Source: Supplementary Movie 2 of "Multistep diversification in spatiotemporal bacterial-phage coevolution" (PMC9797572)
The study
The authors co-culture motile E. coli MG1655 (carrying a fluorescent-protein and kanamycin-resistance plasmid) with the lytic phage T7 on soft agar that the bacteria can swim through, film the plates, and later test and sequence isolates.

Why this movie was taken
It is the second, 'continual' round. After a first 7-day round, one small local sample from each of four replicate plates was put at the centre of a fresh plate (14 cm dish, 0.3% agar in LB, 30 °C) and followed for 8 days. The four panels are the four plates. Images are dark-field greyscale, with the first image subtracted; brighter pixels are read as more bacterial growth, and a fall from an earlier maximum as phage lysis. Phages themselves are not visible. Raw images were taken every 10 min; the movie uses 340 with logarithmically increasing gaps, so follow the printed clock and time-bar (hours). In the bottom-left plate some inoculum dripped off-centre at the start; this is not contamination. Which replicate is which panel is not stated.

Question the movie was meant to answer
How does brightness change over space and time on each fresh plate, and do the four plates behave alike?

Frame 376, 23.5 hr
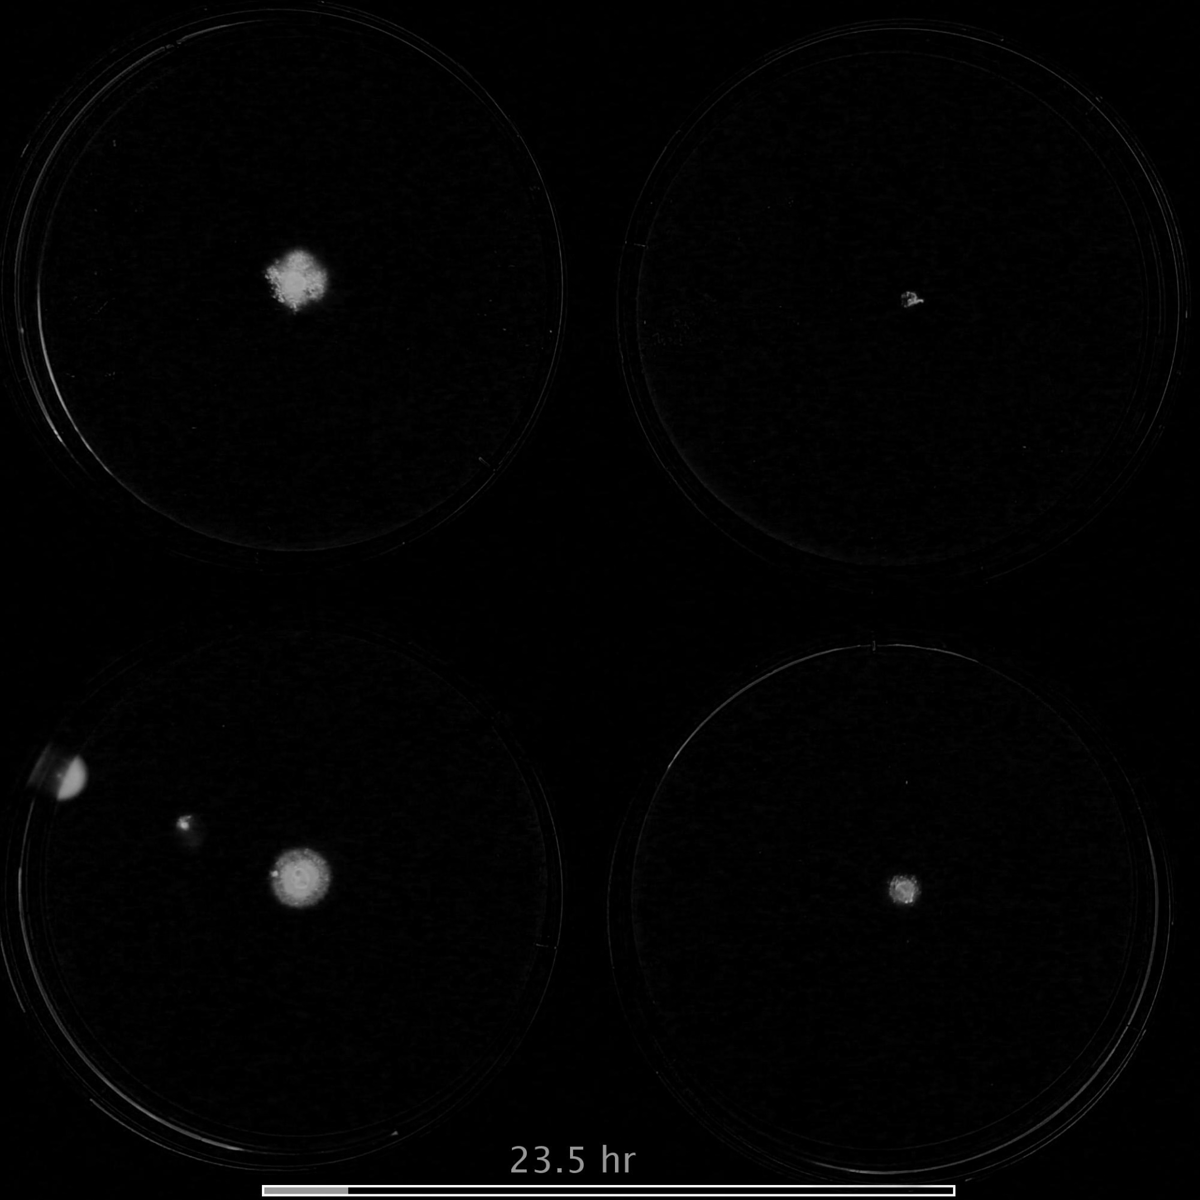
Two partners share each plate. Motile E. coli swim through the pores of 0.3% agar, eat the local nutrients and follow the resulting gradients outward. In the paper's phage-free control movie such cells spread as a smooth wave at about 5 mm/h and fill a plate in about 14 h. T7, which cannot swim, diffuses or is carried on cells. It binds the lipopolysaccharide of the outer membrane, replicates, and in other work bursts its host within tens of minutes. Each inoculum comes from a week of co-culture, so it probably carries survivors of phage selection, possibly with phage. The test is whether these mixtures spread, collapse or coexist on fresh medium, and whether the four agree.

Almost a day in, the central bacteria remain near where they were placed, far short of the control. The plates already differ: the two left-hand populations, visible by about 7 h, are now some 1.5 cm across; the lower-right one, visible by about 13 h, is half that; the upper-right one is only a small cluster that appeared after 19 h, perhaps from few viable founders. At lower left, cells from the middle drip swim out as a smooth cap until about 19 h, then most of that growth disappears by 22 h, leaving a remnant. Fresh growth erased this fast probably means T7 lysis. The drip at the wall is still growing. Continuing lysis, resistance mutations that impair motility, or few founders could each explain the central confinement.

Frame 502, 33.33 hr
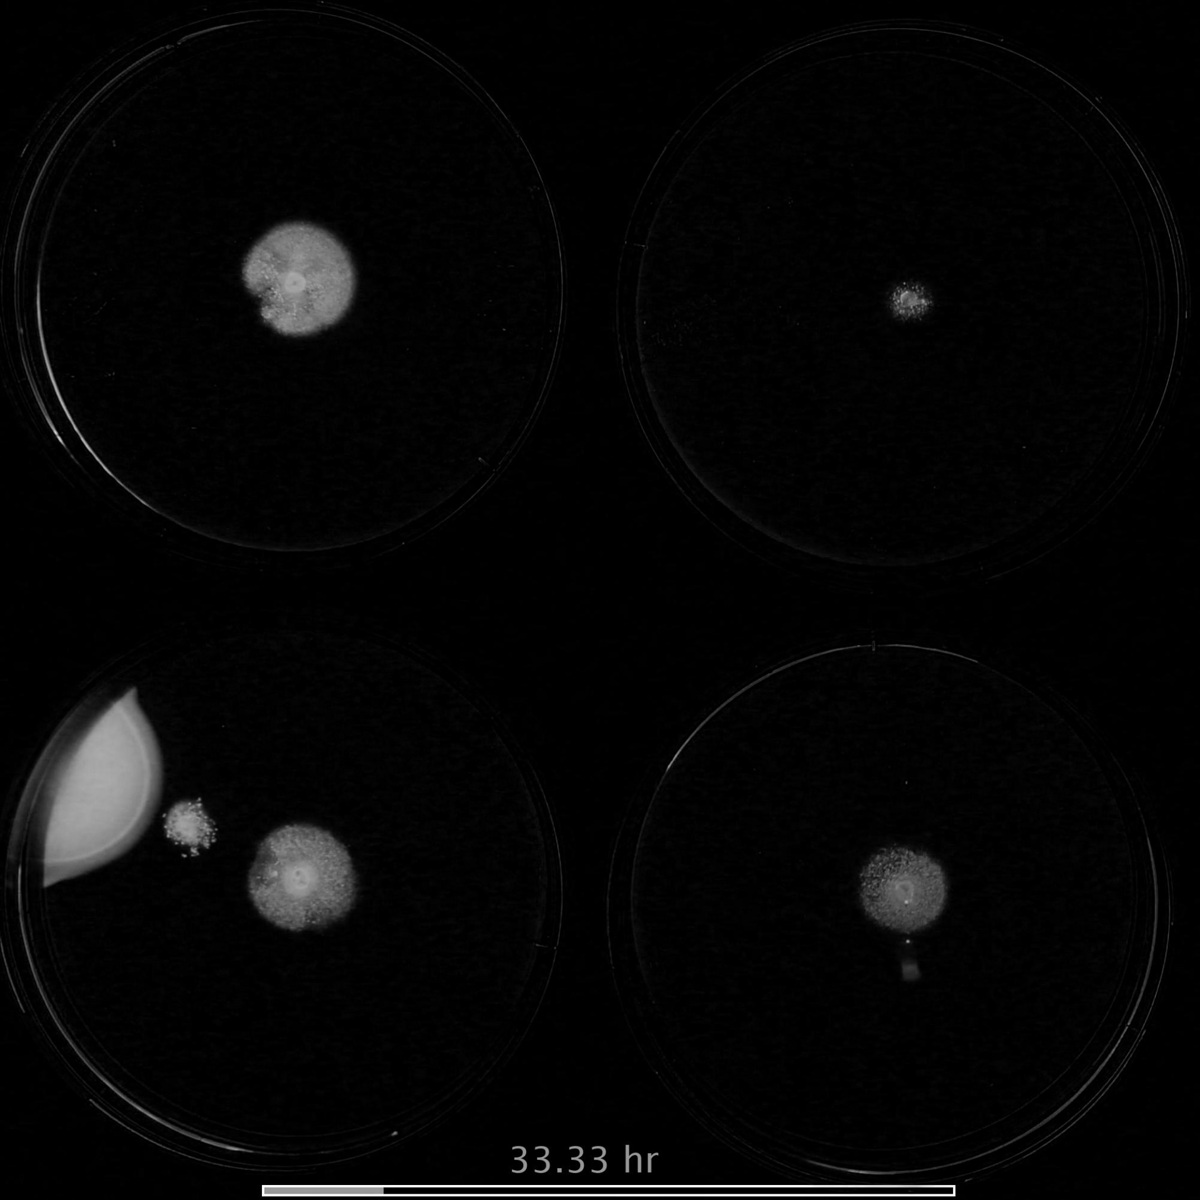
Bacteria now spread at two speeds within one plate. The lower-left drip at the wall swims about 2 cm inward in 10 h (about 2 mm/h) as a smooth, dense, ring-fronted chemotactic wave. That is well above the slow colonies but still less than half the 5 mm/h of the phage-free control, so these cells are probably under little phage pressure without yet moving at full speed. At the end of the interval a flare begins on its lower flank. Medium and temperature therefore do not explain the slow central populations.

Three of those advance at only 0.6–0.8 mm/h, with the lower-right one catching up, and the upper-right cluster at about 0.3 mm/h; their growth is speckled. The middle drip, after its early loss, regrows as a small patch of scattered puncta, possibly resistant clones that survived lysis of their neighbours.

Beside the lower-right colony, a separate satellite appears, fans outward, then leaves a dark gap behind a faint, narrowing patch: probably bacteria swimming ahead while trailing T7 lyses those behind. A notch in the upper-left front could mark local lysis or a poorly motile lineage. Confinement thus likely combines lysis with costly resistance, in unknown proportions.

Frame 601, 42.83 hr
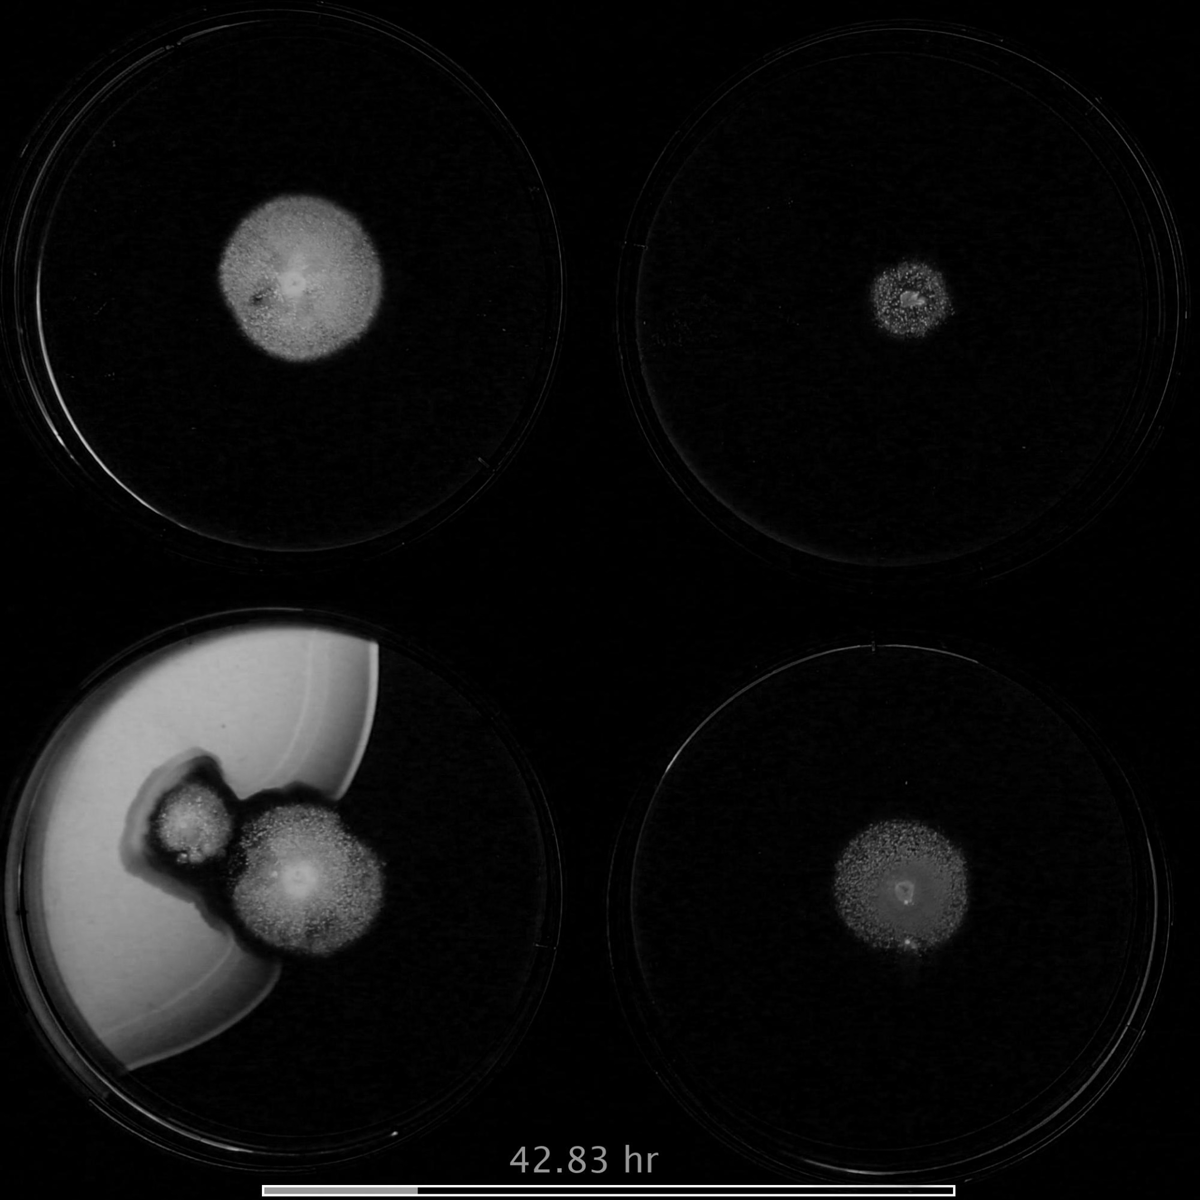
Phage probably now act on the lower-left plate: the fast lineage from the wall drip behaves as T7-susceptible, and the slow populations as if they carry the phage. Between about 33 and 35 h the wave breaks out on both flanks. One arm then swims at 5–7 mm/h, close to the phage-free control, the other at roughly 8 mm/h, each with a second band following, probably on another nutrient. Faster swimmers may have emerged on both flanks, or local conditions near the wall may help them. Where the wave meets the middle drip and then the central colony, its front parts around both. A dark halo opens and eats back into already dense growth at roughly 1 mm/h, its partly cleared rim probably marking ongoing lysis. Nutrient depletion could stall a front but would not so readily erase established cells, and the control lawn keeps its brightness for at least 15 h after filling its plate. The earlier "motile resistant lineage" option is therefore unlikely.

The slow colonies survive and keep growing beside this lysis, so they probably include many resistant cells with phage among them. The other three plates show similar speckled expansion at 0.5–0.7 mm/h, now including the upper-right one. The upper-left notch is overgrown into a dark pocket, and the lower-right satellite patch has faded, consistent with lysis.

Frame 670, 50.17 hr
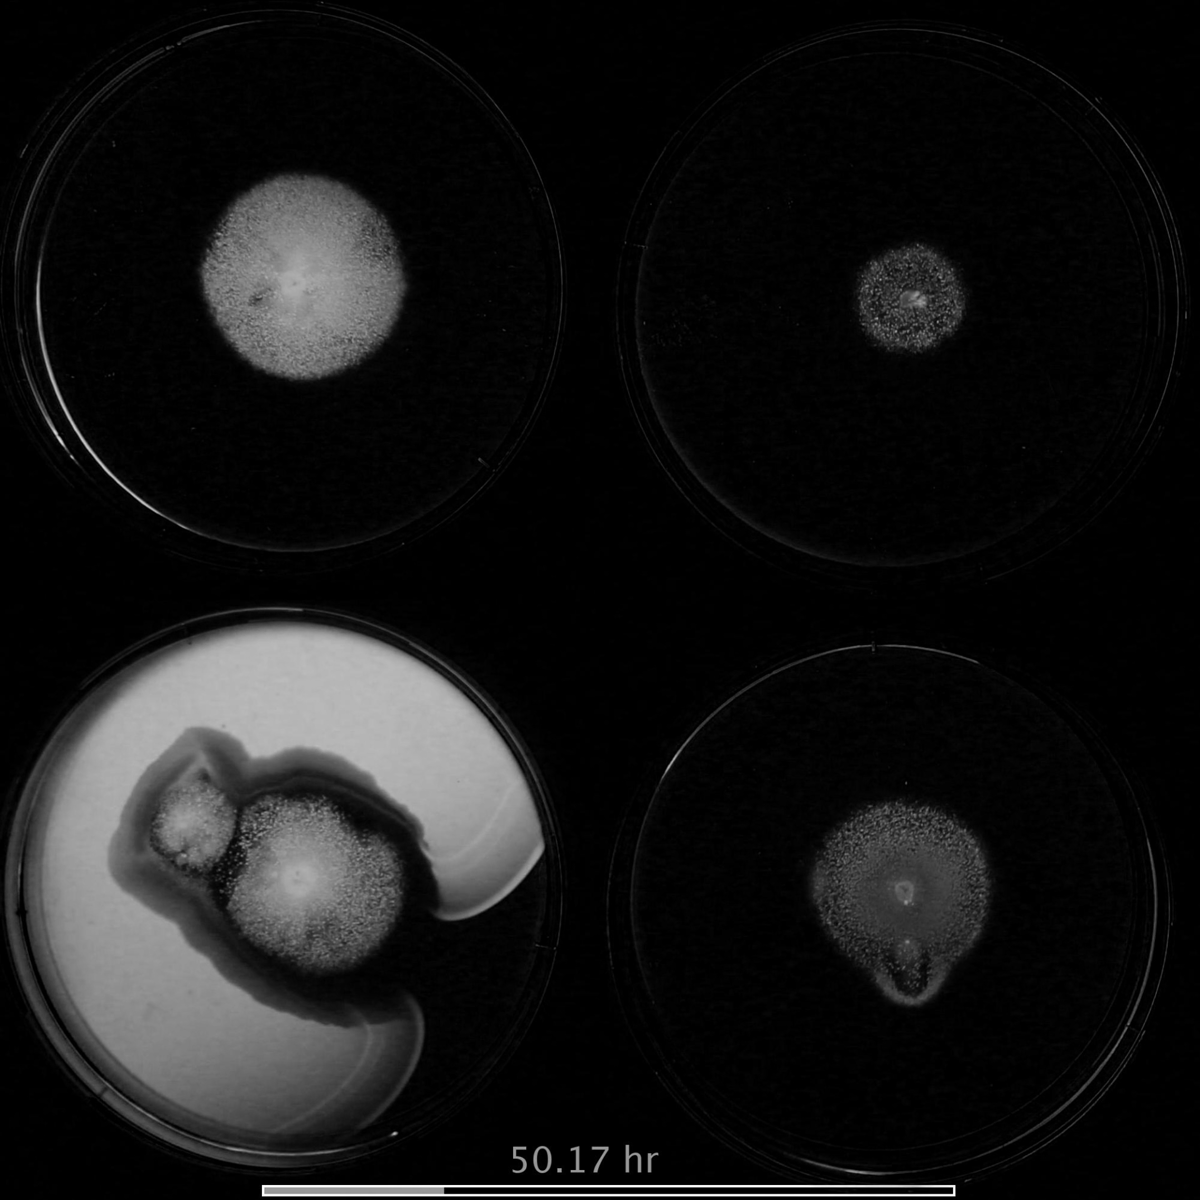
The wave on the lower-left plate outruns the phage but cannot occupy ground near the colonies that probably carry it. Its arms still swim fast, one at 6–9 mm/h and the other at about 5 mm/h, and curl round behind the central colony without meeting, skirting a dark margin where entering cells are probably infected. The halo now borders most of the colony's wave-facing side. It eats at 0.7–0.9 mm/h into the lawn beside the central colony, but at only 0.2–0.4 mm/h into the older lawn beside the middle drip, so hosts that have exhausted their nutrients may support slower T7 spread.

The central colony advances about 0.6 mm/h into fresh medium yet barely toward the wave, and the middle drip has almost stopped. Nutrients consumed by the wave probably limit these cells.

At lower right, the faded satellite was not a dead end: from its site a lobe pushes out at nearly 2 mm/h, over twice the colony's 0.7. Its bright rim encloses a dark, speckled core, suggesting faster, still-sensitive swimmers with lysis behind and scattered survivors. The upper plates keep expanding steadily at 0.5–0.8 mm/h without such a breakout.

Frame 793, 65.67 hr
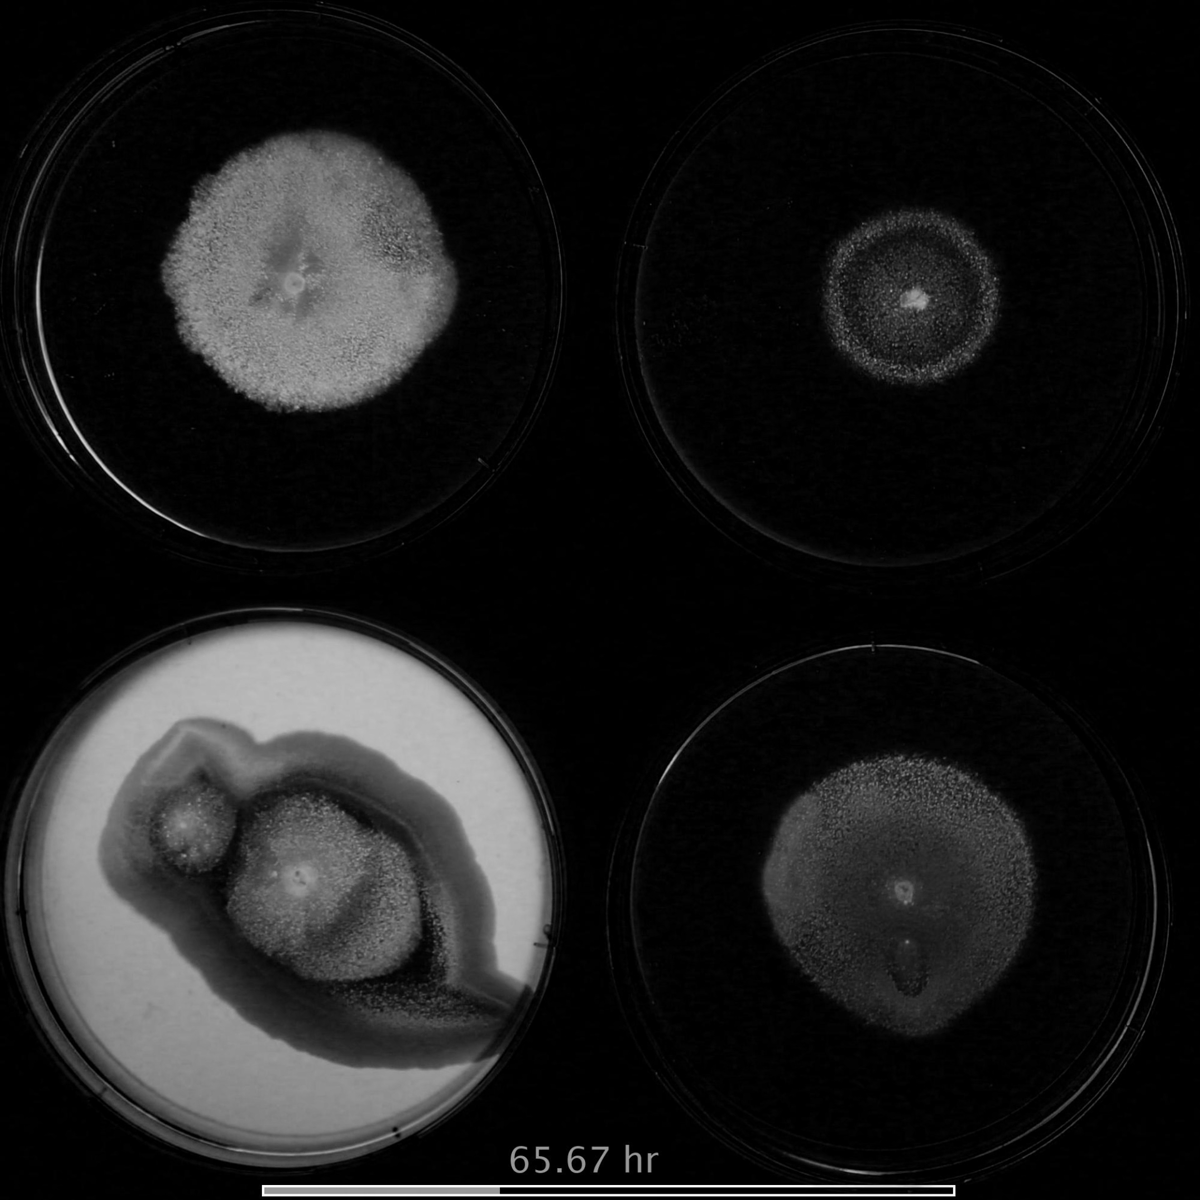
The wave on the lower-left plate has taken nearly all the free medium but still fails near the phage. Its arms close in at the far wall by about 55 h without merging, separated by a dark wedge, probably because incoming cells are lysed. Clearing is now uneven: about 1 mm/h through the most recently grown lawn at first, but only 0.1–0.3 mm/h through the oldest. In other work T7 still lyses starved E. coli, though more slowly (PMC7458820), so host state may set this pace. Puncta and a brighter strip appear inside the cleared zone, possibly resistant survivors. The central colony is boxed in by spent medium on most sides. A dark band opens across it, and its older part loses about a third of its brightness after 58 h, so many of its cells were probably still sensitive or are now starving.

At lower right, the breakout slows to about 0.4 mm/h after 52 h, then moves with the colony, which engulfs it; phage probably caught those swimmers. A smoother bulge grows on another flank, perhaps a new lineage.

The upper populations still spread at 0.5–0.9 mm/h. Upper-left cells thin around the inoculum; upper-right growth concentrates in a rim around a dimmer interior, from lysis or less growth there.

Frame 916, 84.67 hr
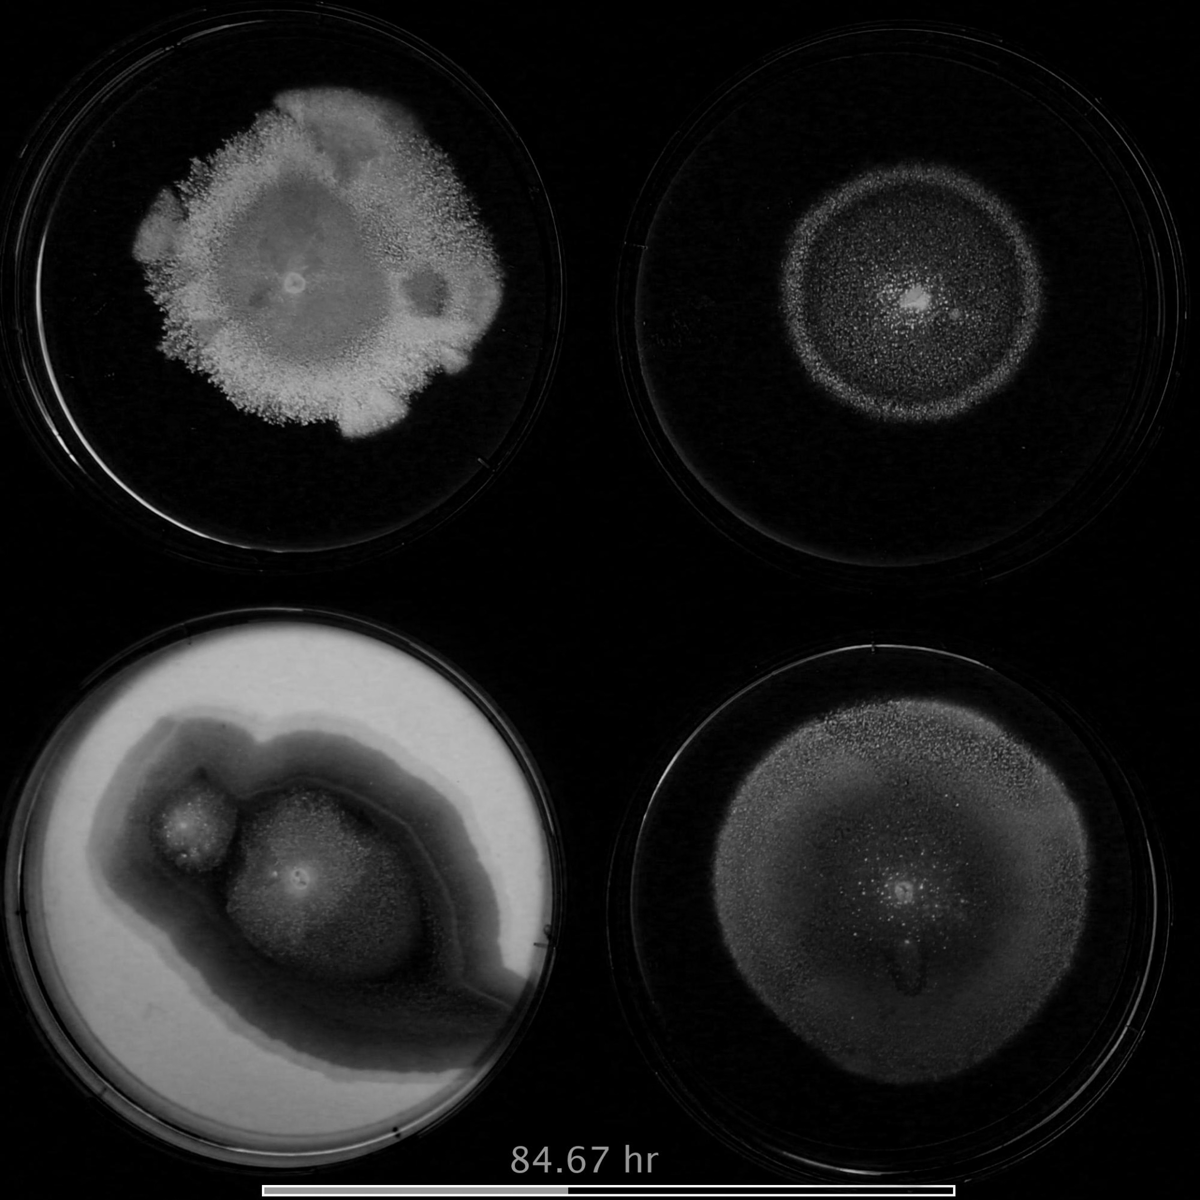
Slow spread no longer protects the bacteria: growth collapses behind the fronts, most strikingly at upper left. There, thinning round the inoculum becomes a sharp-edged clearing about 2 cm in radius, advancing at roughly 0.8 mm/h and turning granular growth smooth and dimmer. T7 is probably lysing still-sensitive or partly resistant cells; an evolved phage or starvation could contribute. The granular front slows to 0.2–0.4 mm/h in places, while smooth fans break out, probably faster-swimming lineages. Dark pits open behind the fans on two flanks, so phage may be following.

At lower right, the flank bulge merges into an even front (0.7 mm/h), and bright puncta, probably resistant clones, grow within the dimming centre. Puncta also brighten at upper right behind its 0.6 mm/h rim.

At lower left, the halo's sharp edge halts by about 72 h. From it a second, shallower step sets out into the dense lawn at about 0.35 mm/h, removing only some 10–20% of the brightness. Its steady pace suits phage spreading through a lawn that lyses only in part, since in other work T7 crosses E. coli lawns at about 0.2 mm/h (PMC4690605); a starvation response is possible. The last-grown crescent of the central colony loses nearly two-thirds of its brightness between 66 and 79 h, and the puncta in the cleared zone fade, which argues against full resistance in either.

